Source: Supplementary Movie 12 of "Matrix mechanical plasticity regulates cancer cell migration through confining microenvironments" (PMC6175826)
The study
The authors embed human breast cancer cells (MDA-MB-231) in 3D hydrogels made of interpenetrating networks (IPNs) of alginate and reconstituted basement membrane matrix. The gels have similar stiffness and pores below about 40 nm, but differ in mechanical plasticity, i.e. how much deformation stays after a force is removed. They film the cells with and without drugs against the cytoskeleton and its regulators.

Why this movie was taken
It is the control for the drug movies: cells in high-plasticity (HP) IPN with vehicle alone, in medium with serum and EGF. Cells express RFP-LifeAct, which labels F-actin (red). Single panel, a rendered view of a confocal stack spanning 40 µm in depth. White lines are tracks of cell centroids, drawn for the whole movie from the first frame; white squares appear to mark the current centroid. Thin grey lines are a grid. One frame every 20 min; the printed clock runs from 0:00 to 14:40 h. Scale bar 30 µm.

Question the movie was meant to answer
What do the shapes and positions of untreated cells in this gel do over about 15 h, and how does this vary between cells?

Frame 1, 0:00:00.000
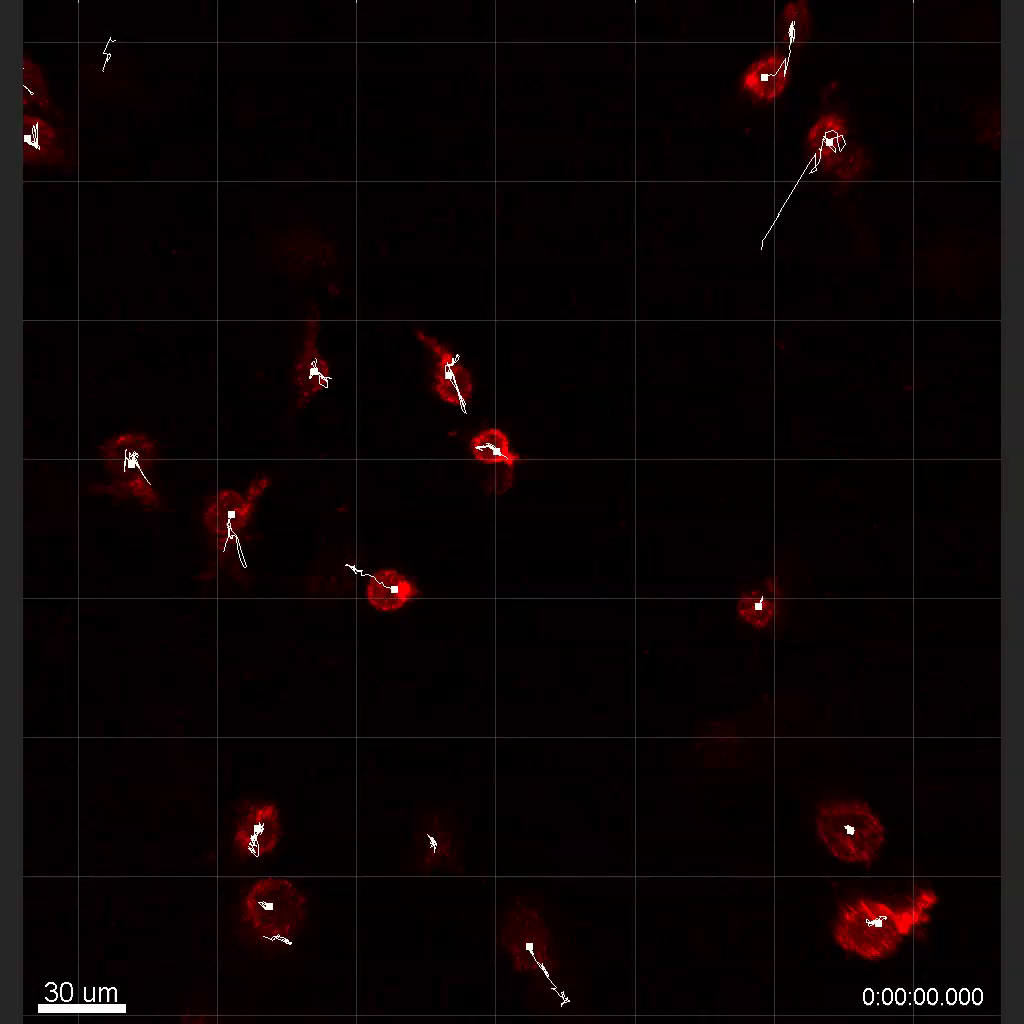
MDA-MB-231 breast cancer cells sit enclosed in a gel whose pores, below about 40 nm, are far too small for a cell body or nucleus to slip through. The basement-membrane component offers laminin and collagen IV for integrins to grip, while mammalian cells have no enzyme that cuts alginate. To move, a cell must therefore probably push the network open; in other work, protrusions of cancer cells permanently deform plastic basement-membrane gels (PMC9523704). Actin polymerisation can extend protrusions and myosin II can pull on the matrix; in a highly plastic gel part of each deformation should remain, leaving room to follow. Serum and EGF favour protrusion. This control asks what cells do with that machinery intact.

At the start, most cells have rounded bodies roughly 12–22 µm across, several with LifeAct-labelled F-actin concentrated in a cortical rim. Several are already polarised: one round cell below a close central pair carries a dense actin cap on one side and has a much dimmer rounded body about 15–20 µm from its other side, a cell to its left has a blunt arm, and the brightest cell, in the lower right, extends a thick, actin-rich protrusion about as long as its radius or more. Others look smooth and round. The pre-drawn tracks forecast similar variety, from tight tangles to displacements of tens of micrometres. The gel is unlabelled, so any opening in it must be inferred.

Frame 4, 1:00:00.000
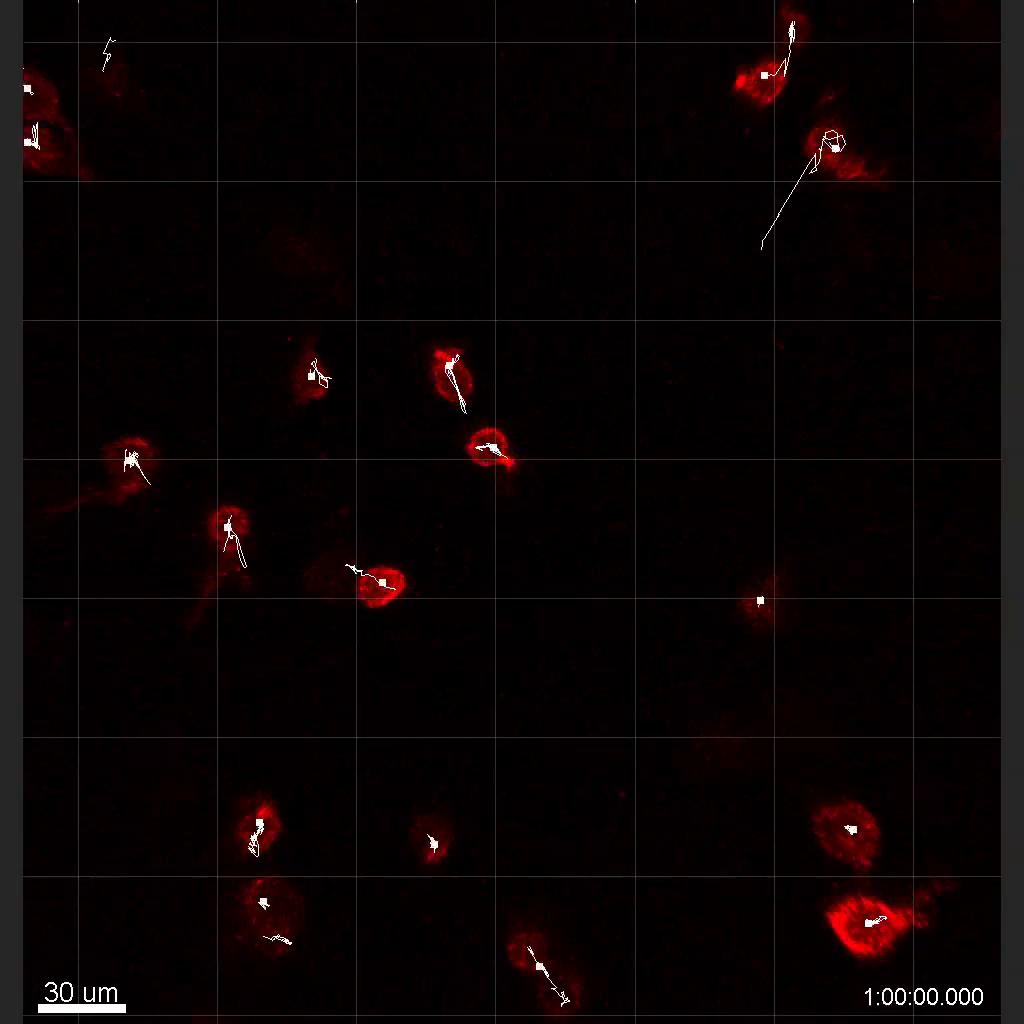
Over this first hour the cells mostly turn over protrusions rather than travel, as if testing the gel in several directions. The cell that had a blunt arm loses it within 20 min, then by 1 h has a faint, thin process on roughly the opposite side; its centroid shifts about 5 µm that way, partly because its shape changed. Its neighbour at the far left swaps directions outright: a thin process lengthens to about 24 µm from the body centre by 0:40, then is gone at 1 h while another, roughly 80° away, extends. The upper-right cell meanwhile thickens a faint extension into an actin-rich arm. The brightest cell's thick protrusion tapers, then fades to faint remnants while F-actin stays strong in the body, consistent with actin disassembly and perhaps myosin-driven retraction.

The centrally placed cell with the actin cap loses that cap, elongates and shifts about 4 µm away from where it was, toward the dimmer body beside it. The cap therefore did not mark a lasting front; it may have been a contracting rear or an abandoned protrusion. Meanwhile the large round cell above the brightest one barely moves. Extending a protrusion is evidently easier than moving the body, probably because the bulky nucleus needs a wider opening.

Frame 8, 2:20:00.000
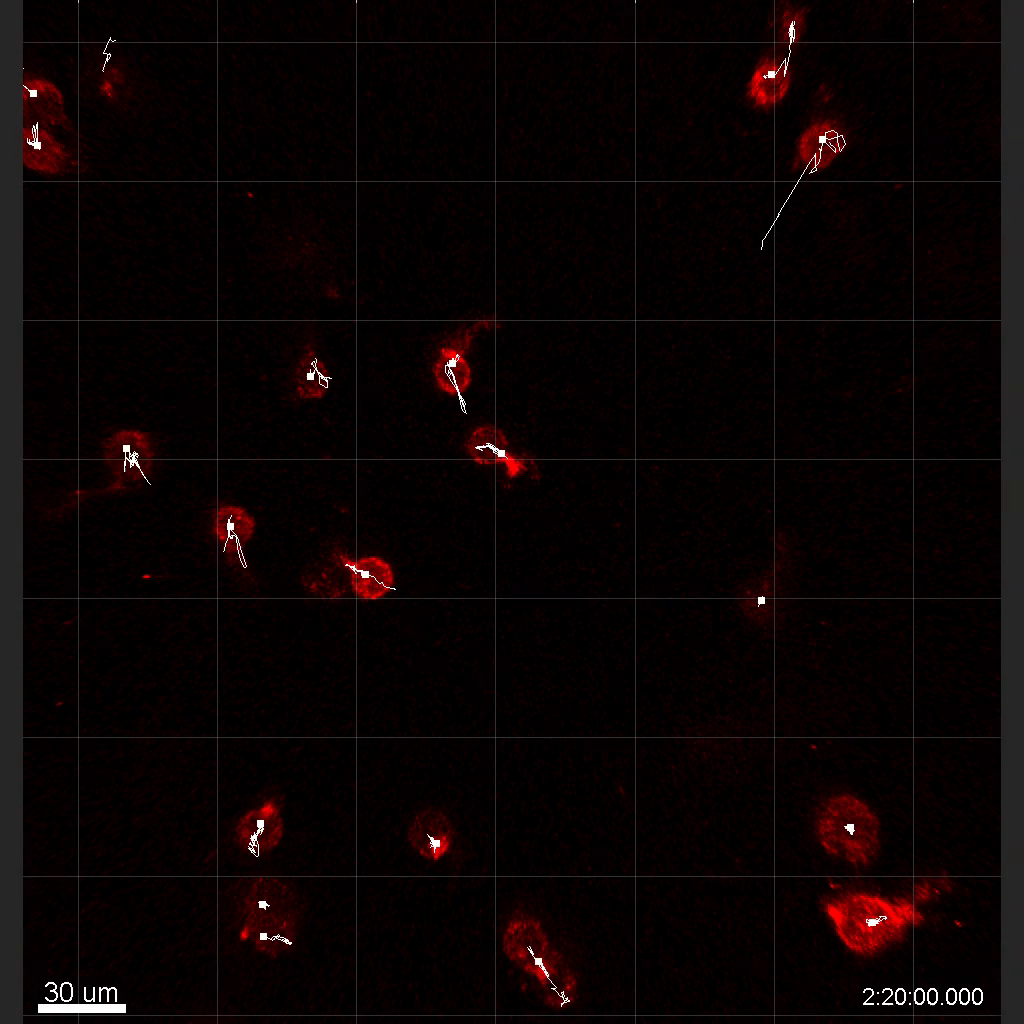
The cells are now committing protrusions to different degrees, and F-actin is concentrating where they do. Of the two close central cells, the lower one builds a small cortical bud into a dense actin knob by 1:40 and holds it in the same place to 2:20, while its round body barely moves. The upper one sends two short arms from its actin-rich pole by 2:00, but only one remains at 2:20, curving roughly 15–20 µm away; competition for actin or adhesions might explain the choice.

Other cells abandon theirs. The thin process of the far-left cell's neighbour shrinks from 1:20, and the upper-right cell loses its arm by 1:40; both bodies round up, so that second cell's 5 µm centroid shift is largely a shape change.

The round cell below the central pair is different: its body moves about 4 µm further in the direction it took in the first hour, closing on the dim body beside it. That body was there from the start and now brightens into a separate neighbour, probably by coming into the imaged depth or gaining F-actin. The mover sends no long arm ahead, so slow body movement does not always follow a conspicuous protrusion; gel opening and traction remain unseen.

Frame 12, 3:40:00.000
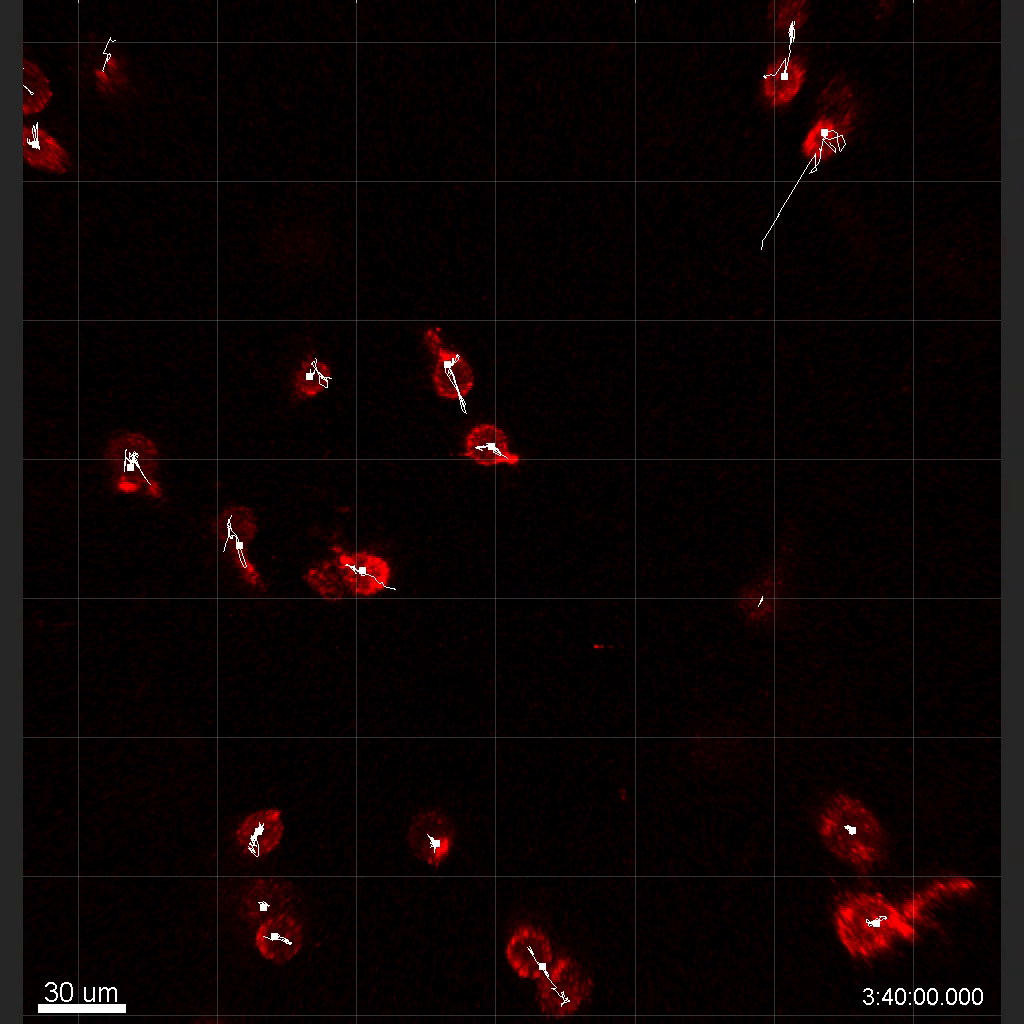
The cells are now rebuilding protrusions, but most bodies still do not follow. The brightest cell regrows an actin-rich arm where faint remnants lingered, reaching nearly 30 µm beyond its body by 3:40 while its centroid shifts only 1–2 µm. The new arm points within a few degrees of the first one. Reusing a softened or opened route would fit a plastic gel, but persistent polarity would also explain it.

The upper central cell loses its curved arm by 3:00 and extends another in a different direction by 3:40, from the same actin-rich pole. Its polarity therefore outlasts individual arms. Its lower neighbour's knob narrows as its centroid returns toward the body. At the left, the thin process disappears by 2:40 and F-actin gathers at the cell's lower edge; the next cell sends F-actin into a new arm while its body stays nearly fixed.

Below the central pair, the slowly moving round cell and its neighbour now touch, each with its own F-actin rim. The mover gathers F-actin into a knob near the contact and advances only a few more micrometres, so the neighbour may be blocking it. One upper-right body also moves about 5 µm, mostly after 3:00.

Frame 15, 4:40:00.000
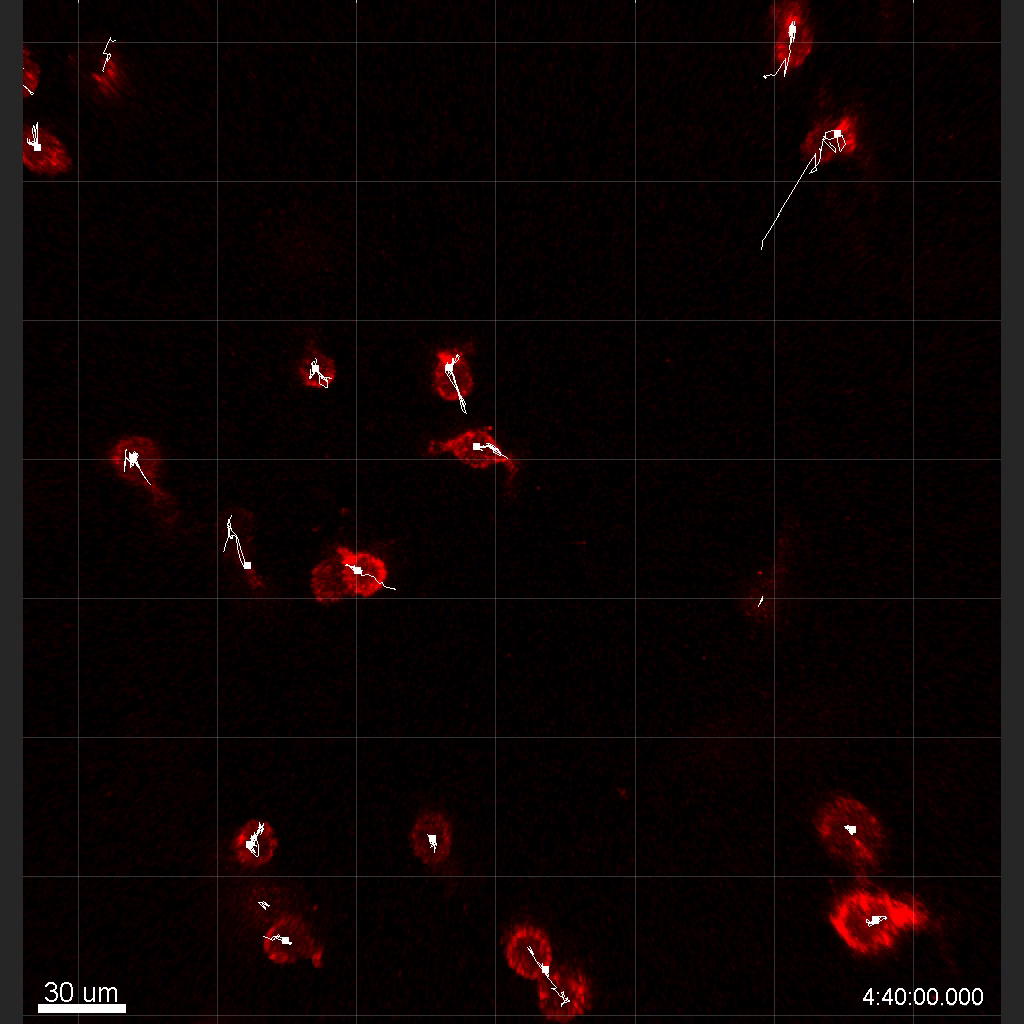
One cell is now moving its body rather than only remodelling its edges. The rounded upper-right body vacates its former position, elongates and advances roughly 15 µm, about half of it by 4:00 and the rest between 4:20 and 4:40, so it moves in steps. It ends overlapping the place of a dimmer body that has sat there since 0:00, with a dense F-actin knob at its leading end. That earlier signal belongs to a separate body, partly outside the field, so it is not a path built by this cell's own arm; whether the two cells touch or pass at different depths is unclear.

Elsewhere protrusions still cycle. The brightest cell's arm shortens and thickens into a blunt stub while its body stays put. The upper central cell pulls its arm into a dense cap at the same pole by 4:40. Its lower neighbour becomes spindle-shaped, growing an arm opposite its old knob; its 5 µm shift is partly a shape change.

The 7 µm centroid jump of the far-left cell's dim neighbour looks like fading body signal beside a bright arm, not travel. Below the central pair the two touching cells stay in place.

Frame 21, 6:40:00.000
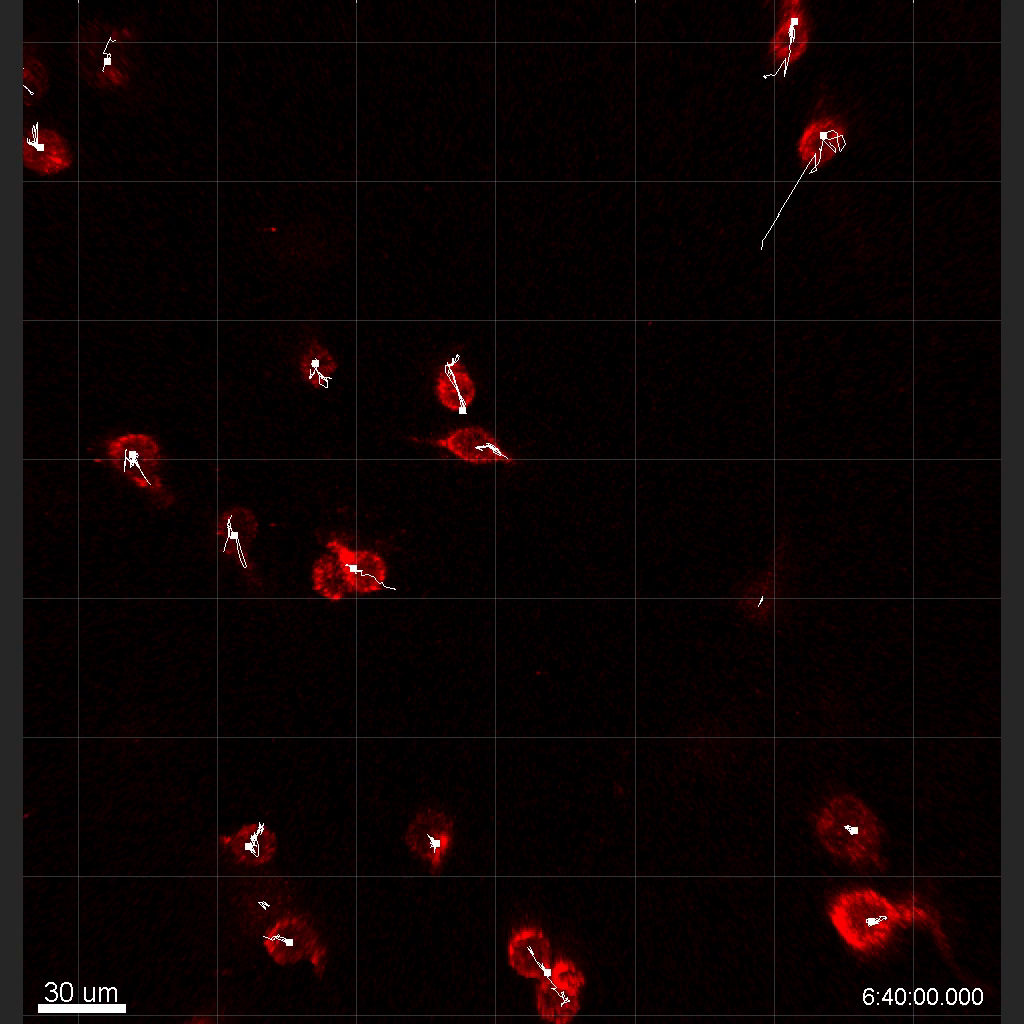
Most cells are now completing whole protrusion cycles without moving their bodies. The far-left cell's arm brightens toward its tip at 5:20, over 20 µm from the body centre. F-actin gathers into a knob by 5:40, then draws back over the next hour while the body stays put. The knob probably marks contracting or collapsing actin. The lower of the two upper-right cells does the same at the same time: a curved arm at 5:20 becomes a dense knob at 5:40, and the body is round by 6:40.

The brightest cell's blunt stub sends out a thin, curved arm roughly 30 µm long. It leaves from the same side, but its outer part points about 35–50° away from the earlier arm. That fits a persistent polarity of the cell better than reuse of one softened channel, at least beyond the base. The upper central cell instead loses its cap, and its body shifts about 4 µm away; the 15 µm centroid jump probably comes from merging it with its spindle-shaped neighbour.

The centroid of the far-left cell's dim neighbour returns to its body, confirming no travel. The lower cell of the bottom pair becomes two-lobed, which could mean division, constriction or overlap.

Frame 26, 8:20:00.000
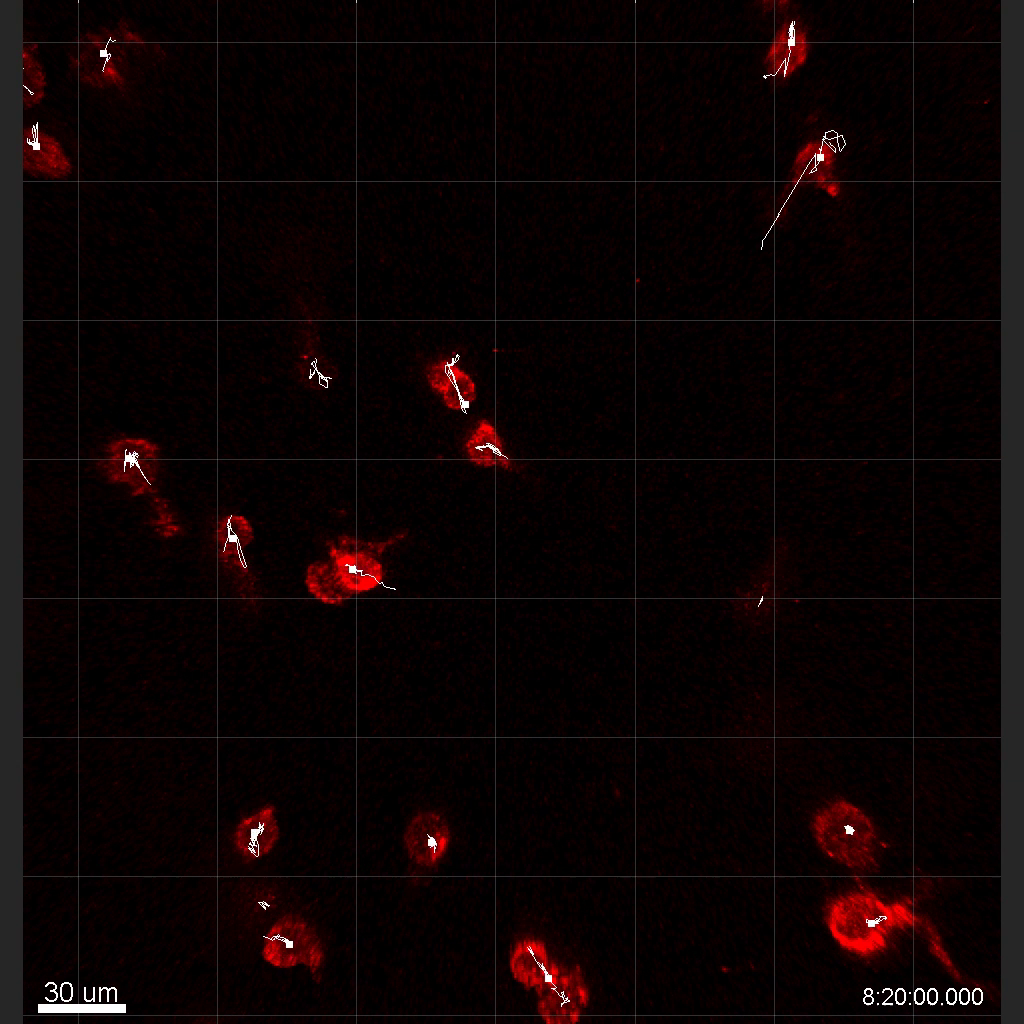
Cells are now keeping or rebuilding arms on sides they have used before, while most bodies stay in place. The far-left cell sends F-actin out again from 7:00 on the side where its arm had drawn back, and holds an actin-rich tip about 22 µm from the body centre through 8:20. The brightest cell keeps its curved arm throughout, yet its body barely moves. A long-lived arm is evidently not enough to bring the body through; the nucleus, or too little traction, may be limiting.

The lower of the two upper-right cells opens a new direction. From 7:20–7:40 it extends a faint, thin arm along the long straight segment of its pre-drawn track, reaching over 30 µm from its starting position by 8:20, while an actin knob forms on a second side and the centroid shifts roughly 7 µm.

The lower central cell does the opposite: its long process thickens at 7:00 and is gone by 7:20, and the body rounds up about 4–5 µm away from that side, then forms an actin-rich cap at 8:00. Below the central pair, two rimmed bodies stay in contact as one sends out a thin arm. The bottom pair's lower cell loses its clear two lobes, weakening the division reading.

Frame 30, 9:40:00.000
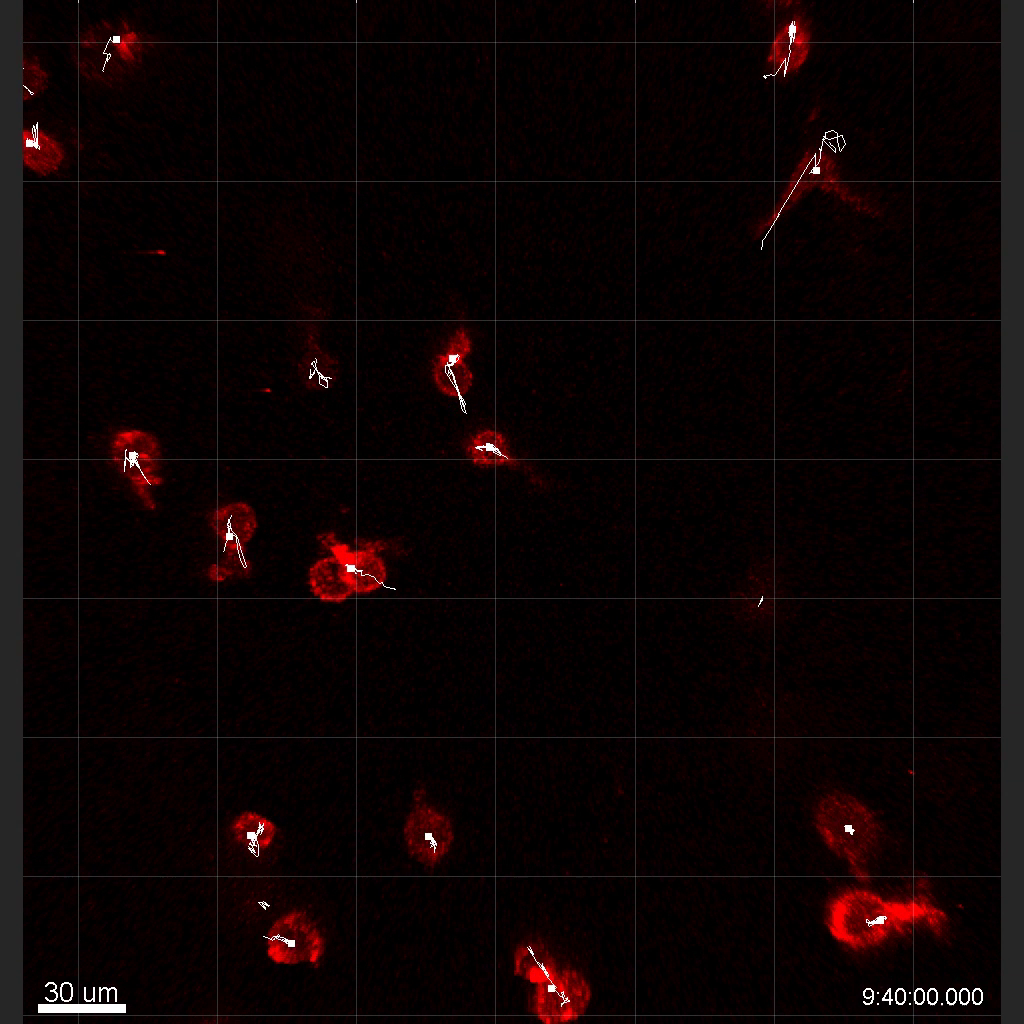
The far-left cell repeats its earlier cycle almost exactly: F-actin brightens at its arm tip by 8:40, condenses into a knob near the body by 9:00, and the knob disperses by 9:40, leaving a short tapered arm on that side. Actomyosin contraction probably draws the tip in, but the unmoved body suggests the adhesions or matrix yield before the nucleus is pulled forward. The brightest cell also loses the outer part of its arm between 8:40 and 9:00, keeping a thicker, actin-rich base.

The bottom pair does bring a body across. Its upper cell, round and rimmed until 8:20, vacates its site within 20 min, leaving a dense F-actin knob there that stays joined to the mass below. Its body has probably squeezed down against or over the lower cell, a shift of about 20 µm with the knob as its rear, though a change of depth could contribute.

The upper-right cell now has two clear diverging arms, one reaching roughly 30 µm along the long straight segment of its track. Its rounded body loses signal, perhaps partly from a move in depth, and no body has entered the arm.

The upper central cell's actin cap becomes a lobe, while its 16 µm centroid jump mostly reflects corrected segmentation; its body shifts only about 4 µm. Its lower neighbour loses its cap and rounds up.

